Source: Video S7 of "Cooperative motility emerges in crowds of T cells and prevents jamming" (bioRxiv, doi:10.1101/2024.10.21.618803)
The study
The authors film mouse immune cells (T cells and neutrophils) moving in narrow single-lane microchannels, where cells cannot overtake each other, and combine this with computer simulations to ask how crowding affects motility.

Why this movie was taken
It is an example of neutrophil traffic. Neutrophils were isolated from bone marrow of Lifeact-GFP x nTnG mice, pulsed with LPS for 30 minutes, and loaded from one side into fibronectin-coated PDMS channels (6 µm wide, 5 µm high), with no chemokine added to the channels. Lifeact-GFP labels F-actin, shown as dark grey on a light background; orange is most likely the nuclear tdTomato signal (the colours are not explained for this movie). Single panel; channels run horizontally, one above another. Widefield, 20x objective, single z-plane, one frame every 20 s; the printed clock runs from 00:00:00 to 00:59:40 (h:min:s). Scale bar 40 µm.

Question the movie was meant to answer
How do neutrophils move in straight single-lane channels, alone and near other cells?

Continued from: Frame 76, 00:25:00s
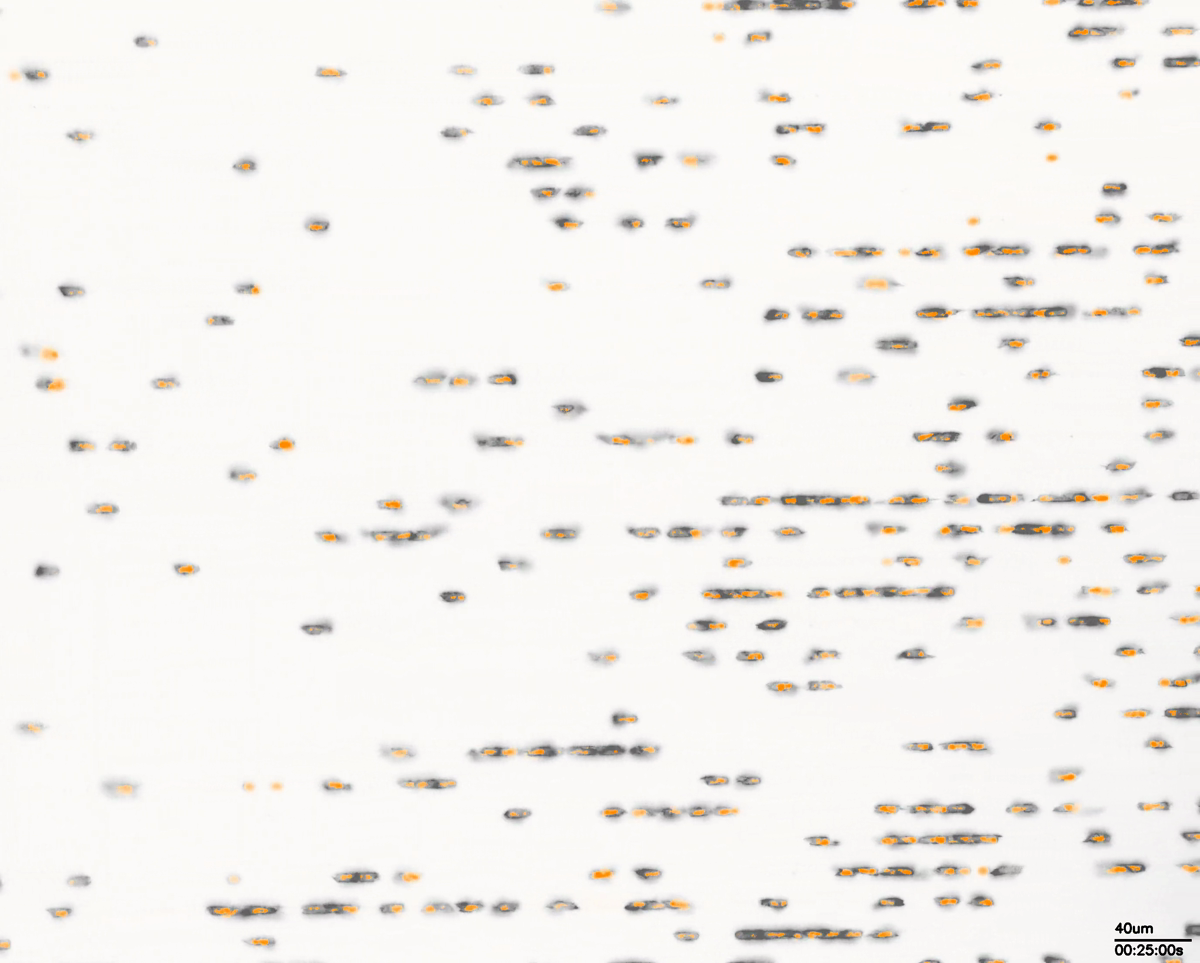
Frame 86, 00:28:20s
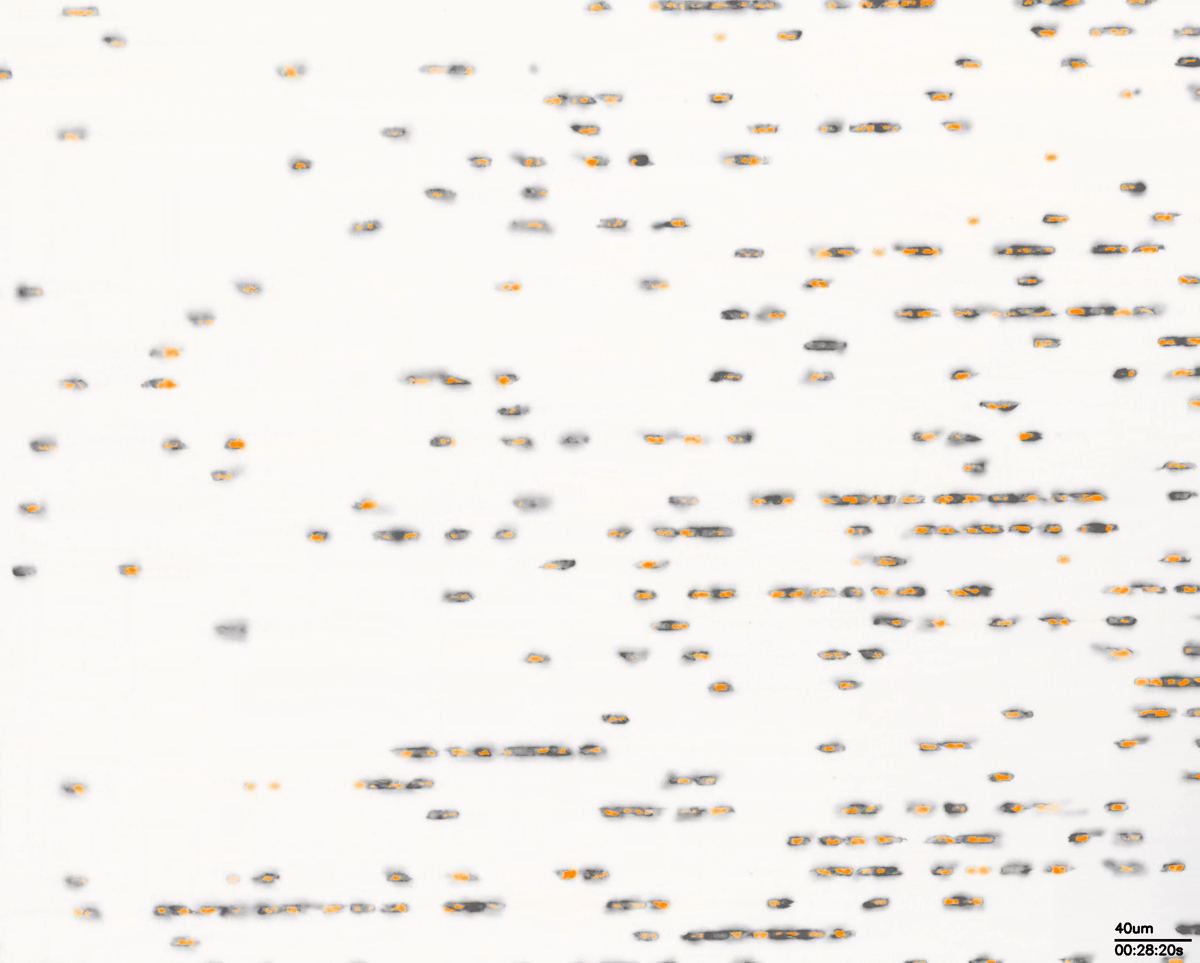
Head-on encounters between neutrophils are ending in more than one way. In the upper sparse channel, the crowdward cell that had almost touched an outward one reversed and ran about 55 µm back out (roughly 16 µm/min), with the other cell behind it falling back. Contact probably moved its actin-rich front to the free end, but spontaneous reversal remains possible. In the lower channel, a crowdward single reached the train's leading cells around 00:26:40 and went no farther. By 00:28:20 the leading cells were shifting outward, while the train's rear had advanced about 28 µm.

In another sparse channel, a crowdward cell with a bright nucleus met an outward cell with a faint one at about 00:27:00, and by 00:27:40 each was beyond the other and still running its own way without slowing. These two most simply slid past each other, so a meeting does not force either cell to turn.

Queues also form in both directions. In a bottom channel, followers closed behind outward leaders into a loose convoy of about 130 µm. In the crowd, a train core kept moving crowdward and joined slower cells behind it, making a nearly continuous queue of roughly 145 µm. A neighbouring train broke into small groups, its rear pair moving crowdward. Length alone therefore does not hold a train together; its cells' polarities probably matter more.

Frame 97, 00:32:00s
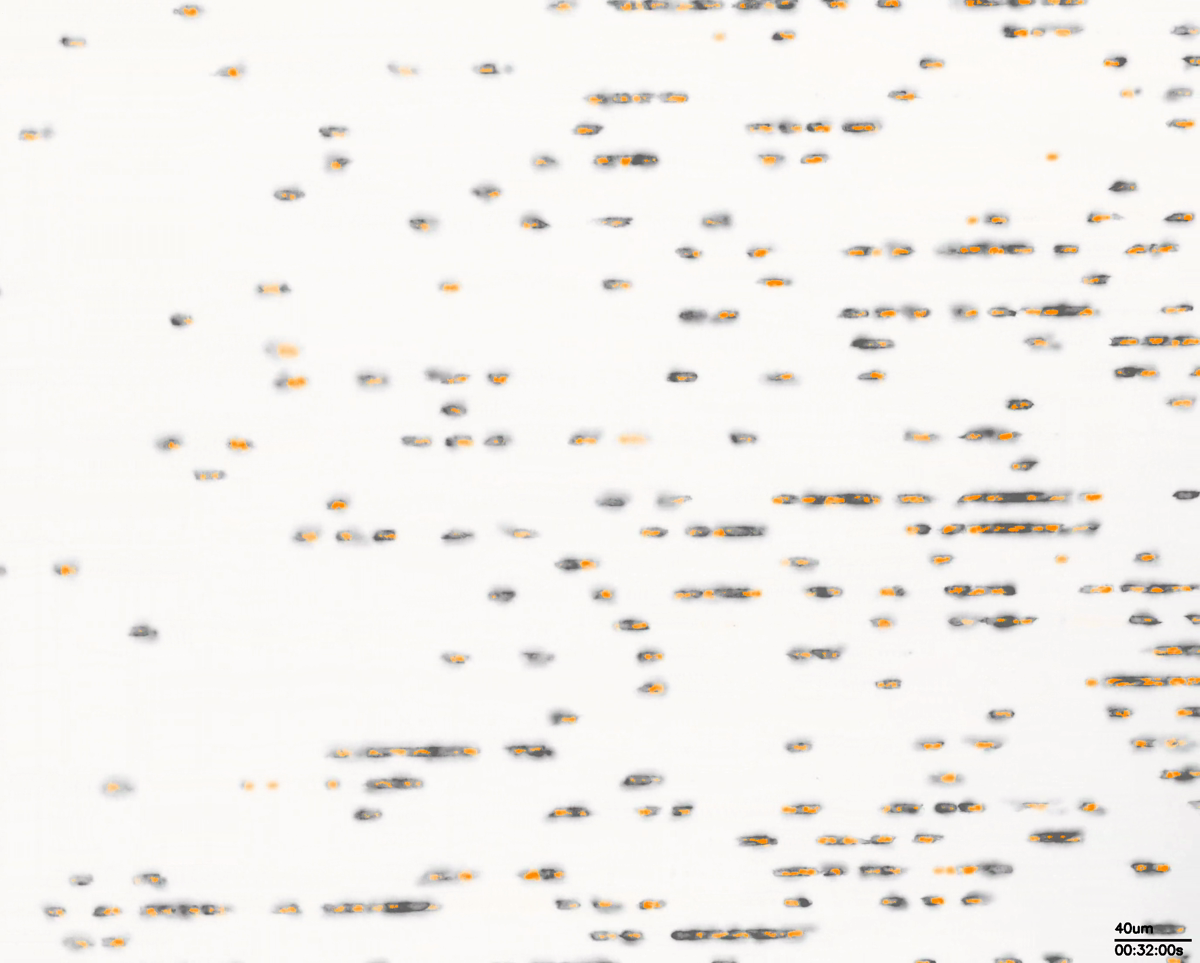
Neutrophil head-on meetings can also turn both cells round. In one sparse channel, a crowdward cell and an outward cell touched at about 00:29:40, stayed together for roughly a minute, then both moved back the way they had come, each keeping its own nuclear and Lifeact brightness on its own side. Each probably rebuilt its actin-rich front at its free end, although contact need not be the trigger.

Uninterrupted singles still run far both ways: two in adjacent channels went more than 60 µm crowdward (about 17 µm/min), while another ran nearly 80 µm outward. This supports self-set polarity over a shared attractant.

In the crowd, one queue divided: its front cells joined a pair ahead, and its rear cells turned crowdward to join the pair behind. A neighbouring queue compacted from its outer end as its front cell retreated about 30 µm.

By contrast, the long lower train advanced roughly 30 µm (about 8–9 µm/min) largely intact, suggesting aligned polarity, although pushing remains possible.

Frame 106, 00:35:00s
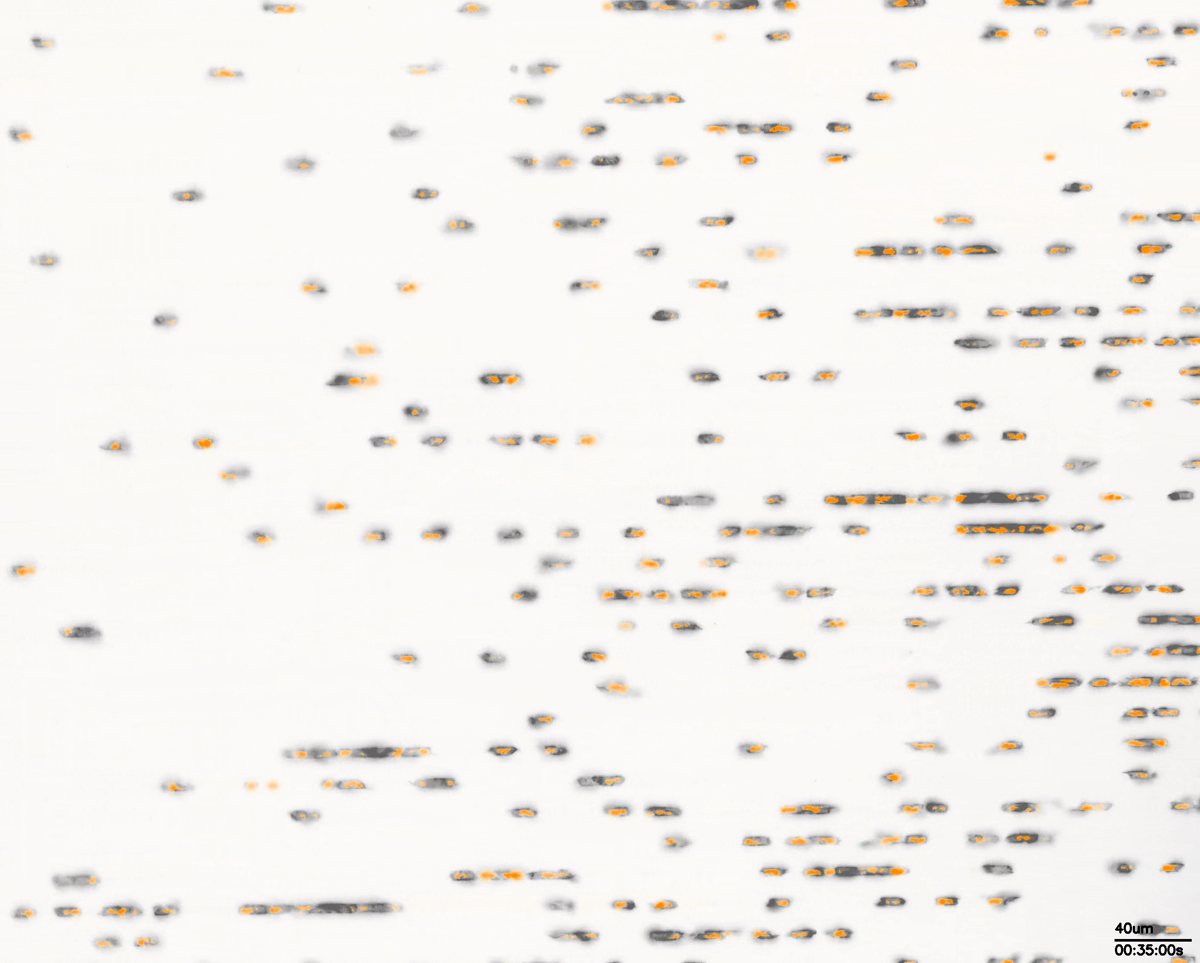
Open channel ahead is not enough to set a neutrophil train moving, so stalling is not just blocking by a slow leader. In the crowd, one lead cell crawled about 33 µm outward (roughly 11 µm/min), but the compact train behind closed up and held its place. Its cells probably have opposed or weak polarities that cancel out. Farther out in the same channel, a train shifted about 20 µm crowdward as a unit while its outermost neighbour moved outward, so collective motion is not tied to the outward direction.

In the next channel up, a front train moved crowdward, shedding its outermost cell, and closed on a nearly stationary train into a queue of roughly 115 µm. A bottom train instead opened from both ends.

The long lower train kept advancing at about 8 µm/min as the pair behind it separated. In the sparsest zone, an outward cell met a crowdward entrant near 00:34:40; they remain in apparent contact, outcome unknown.

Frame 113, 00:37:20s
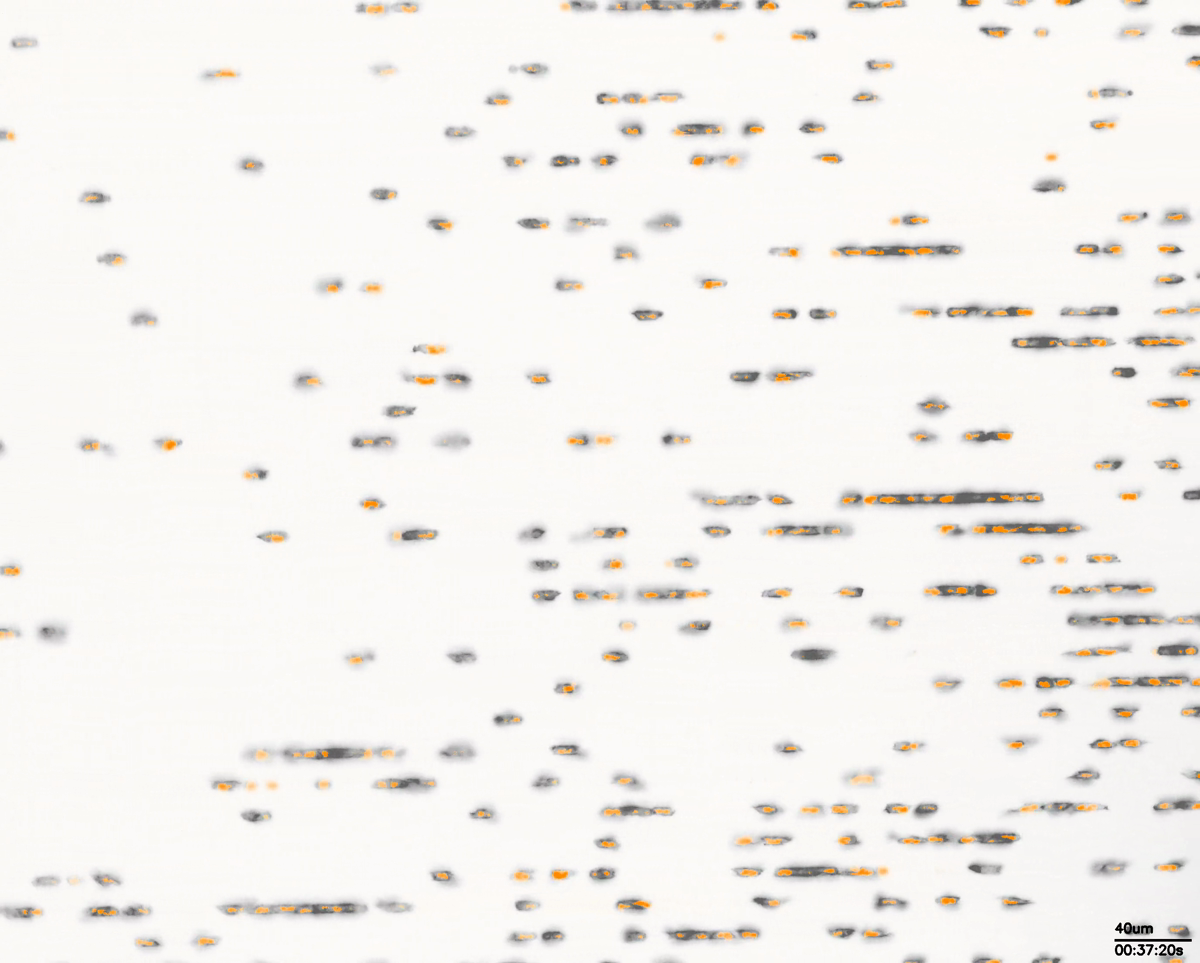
The neutrophils keep exchanging partners, and a runner can go through one contact and straight into the next. In one sparse channel, a crowdward cell with a bright nucleus had been pressed against an outward cell with a faint one; at about 00:35:00–00:35:20 the bright cell emerged on the crowd side and ran nearly 30 µm on, while its partner moved outward from the other side. They most simply squeezed past each other. The runner now nearly touches the outer cell of a second pair, which has also split, that cell moving out to meet it. Two pairs near the uncrowded edge, including the contact I left open, parted without changing places.

In the crowd, opposed motion makes stable jams. The 115 µm queue fused into a nearly continuous train of about 100 µm by 00:36:00, then barely moved, suggesting its cells' polarities cancel. In an upper channel, an outer cell and those behind it closed crowdward by about 28 µm, then stalled once compact. Touching need not mean stalling, though: one tightly apposed pair moved crowdward together at roughly 11 µm/min.

The long lower train kept advancing as one body at about 8–9 µm/min, its leader just beginning to draw ahead.

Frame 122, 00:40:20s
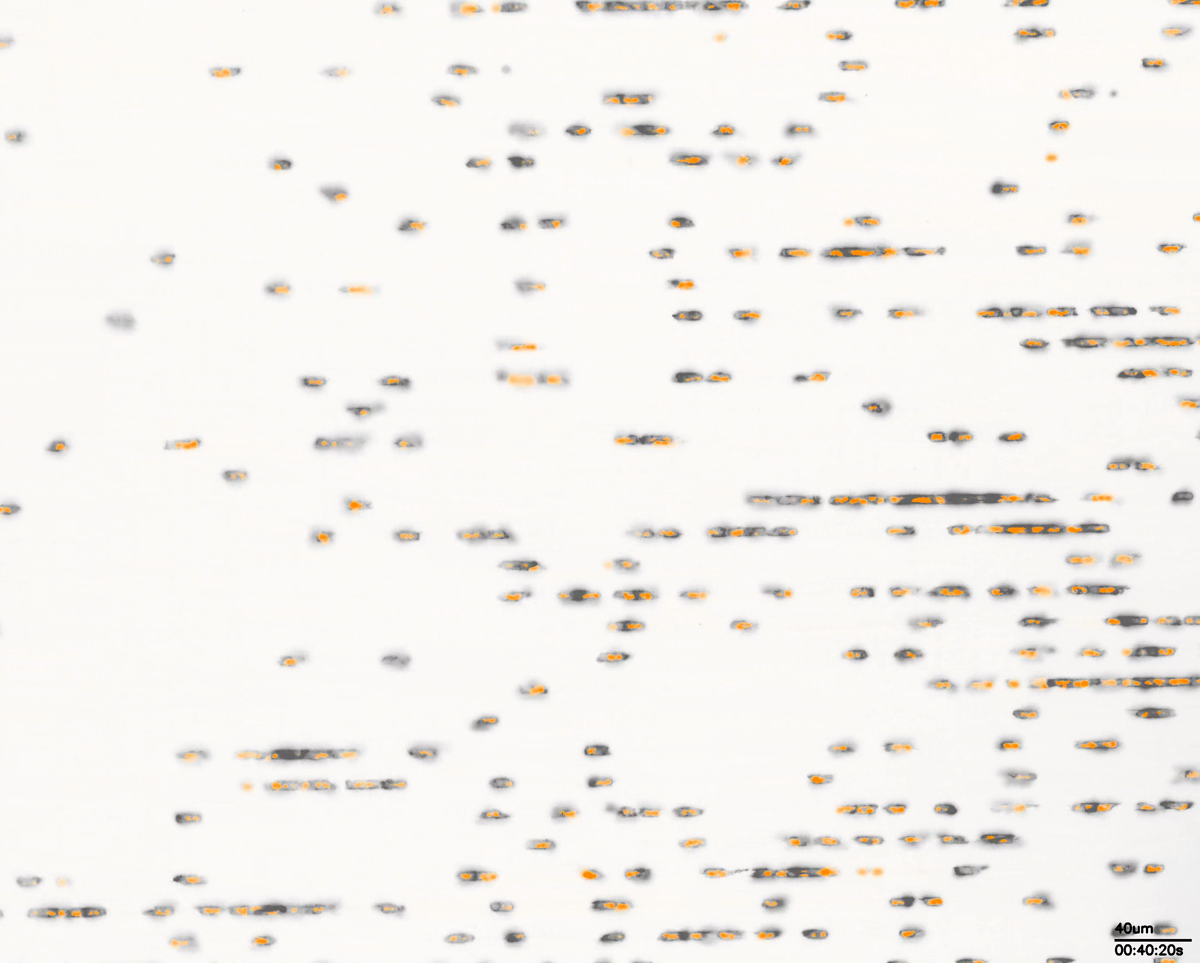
Neutrophil jams are growing from opposed motion. In mid-crowd, a small group crawled about 25 µm crowdward and came up against the stalled 100 µm train, which barely shifted as a unit, leaving a nearly continuous queue of about 160 µm. One channel below, a train opened into singles by 00:38:40, then regrouped farther outward while its rearmost cell crawled crowdward. Cells probably leave or rejoin queues by repolarising, without lasting adhesion, although the label does not show polarity directly.

In the sparse channel, the bright-nucleus runner met the next cell and, after about a minute, again came out on its crowd side, running on crowdward while the passed cell stayed behind and edged outward. In an upper channel, a crowdward cell and an outward cell likewise changed places between about 00:37:40 and 00:39:20. Such exchanges mean a motile cell can sometimes get through a meeting instead of stopping or turning, perhaps because these cells are small or deformable enough.

The long lower train kept up about 7–8 µm/min while its leader pulled ahead, so the cells behind are held to a pace slower than a free cell's.

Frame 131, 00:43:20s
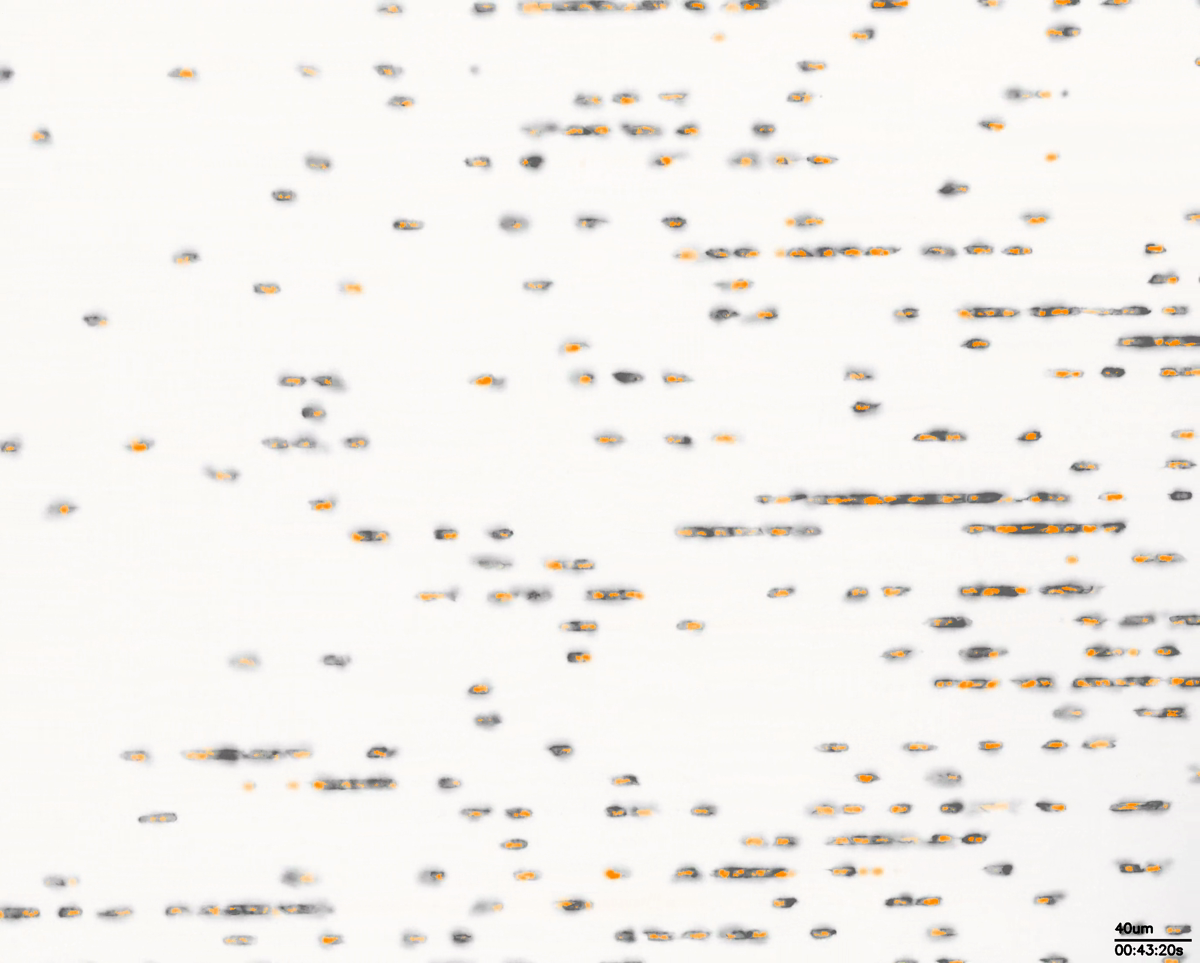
Opposed neutrophil motion is consolidating the jams. In mid-crowd, the two parts of the 160 µm queue closed into one nearly continuous train of about 125 µm, while a pair loosened from its crowd-side end. Its outer edge first moved about 12 µm crowdward, then partly returned, as expected if its cells' polarities compete. One channel below, a single ran about 30 µm crowdward and joined a dense train.

Reversal does not need a visible collision. In an upper channel, a cell left a train's rear and crawled some 18 µm crowdward until about 00:42:00. It then backed outward while two outward-moving cells approached but remained visibly separate. This strengthens the case for spontaneous repolarisation, although brief contact between frames or a diffusible signal remains possible.

Adjacent lower channels differ too. The long train kept its form and travelled outward at about 9 µm/min, while two neighbouring groups merged as the outer one moved crowdward, favouring cell-set polarity over a shared cue.

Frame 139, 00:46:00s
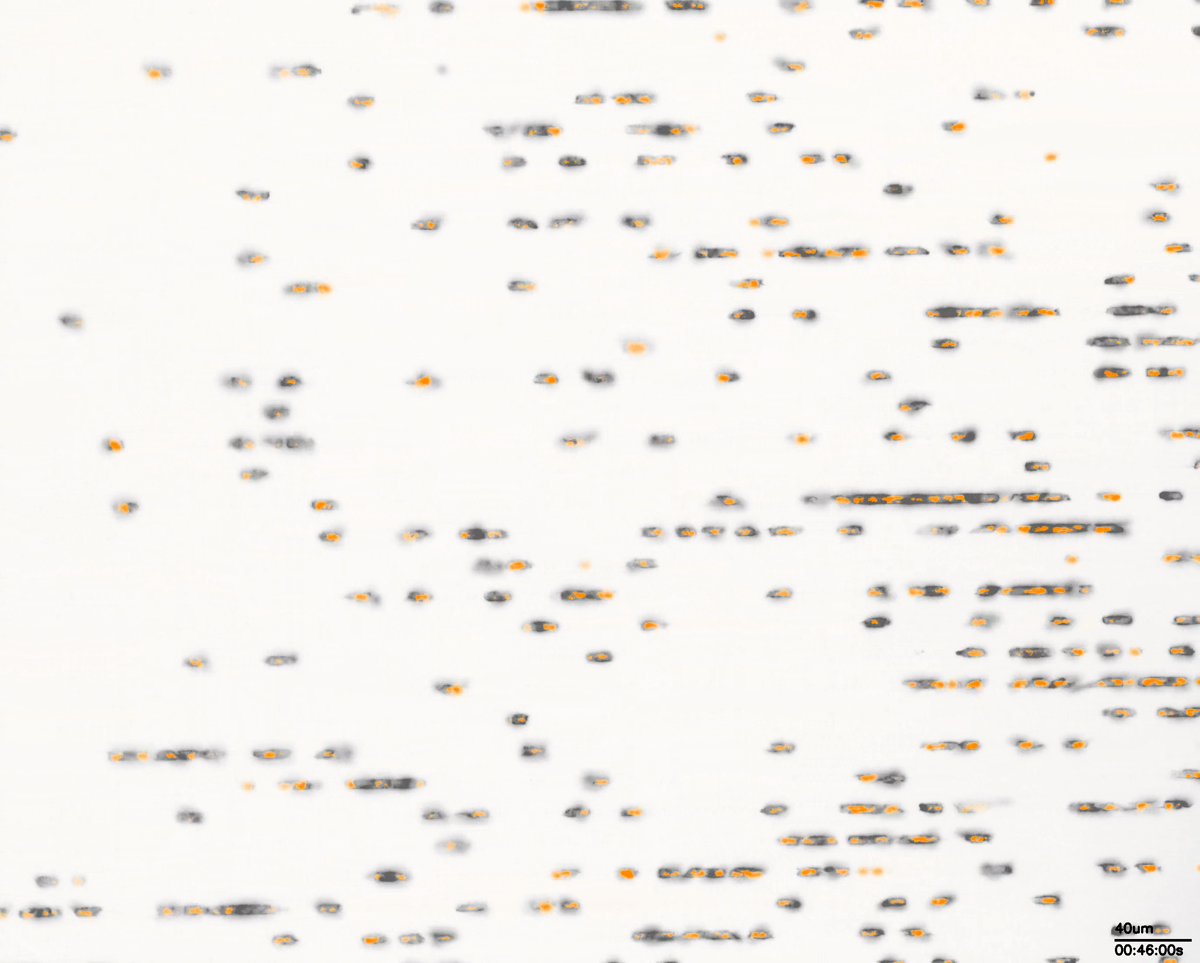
Stalled neutrophil trains are losing cells from their edges rather than moving off whole. In mid-crowd, an outermost cell crawled about 22 µm outward while the jammed core stayed put, so individual motors probably still work inside a jam. One channel below, a train opened into singles: its rear cell crept roughly 24 µm crowdward as a cell left the next train and came toward it.

Opposed motion also rebuilds contacts. A crowdward single joined an upper train's front by about 00:45:00, while that channel's rear cells moved crowdward. In the sparse zone, two cells have just met head-on. The long lower train nearly closed on a leader that stalled after about 00:44:20, again suggesting that the leader sets the pace.

One correction: not every nuclear spot with little Lifeact is dying or debris. One ran about 40 µm crowdward (roughly 15 µm/min), so it is probably a motile cell with weak reporter or out of focus; others remain fixed.

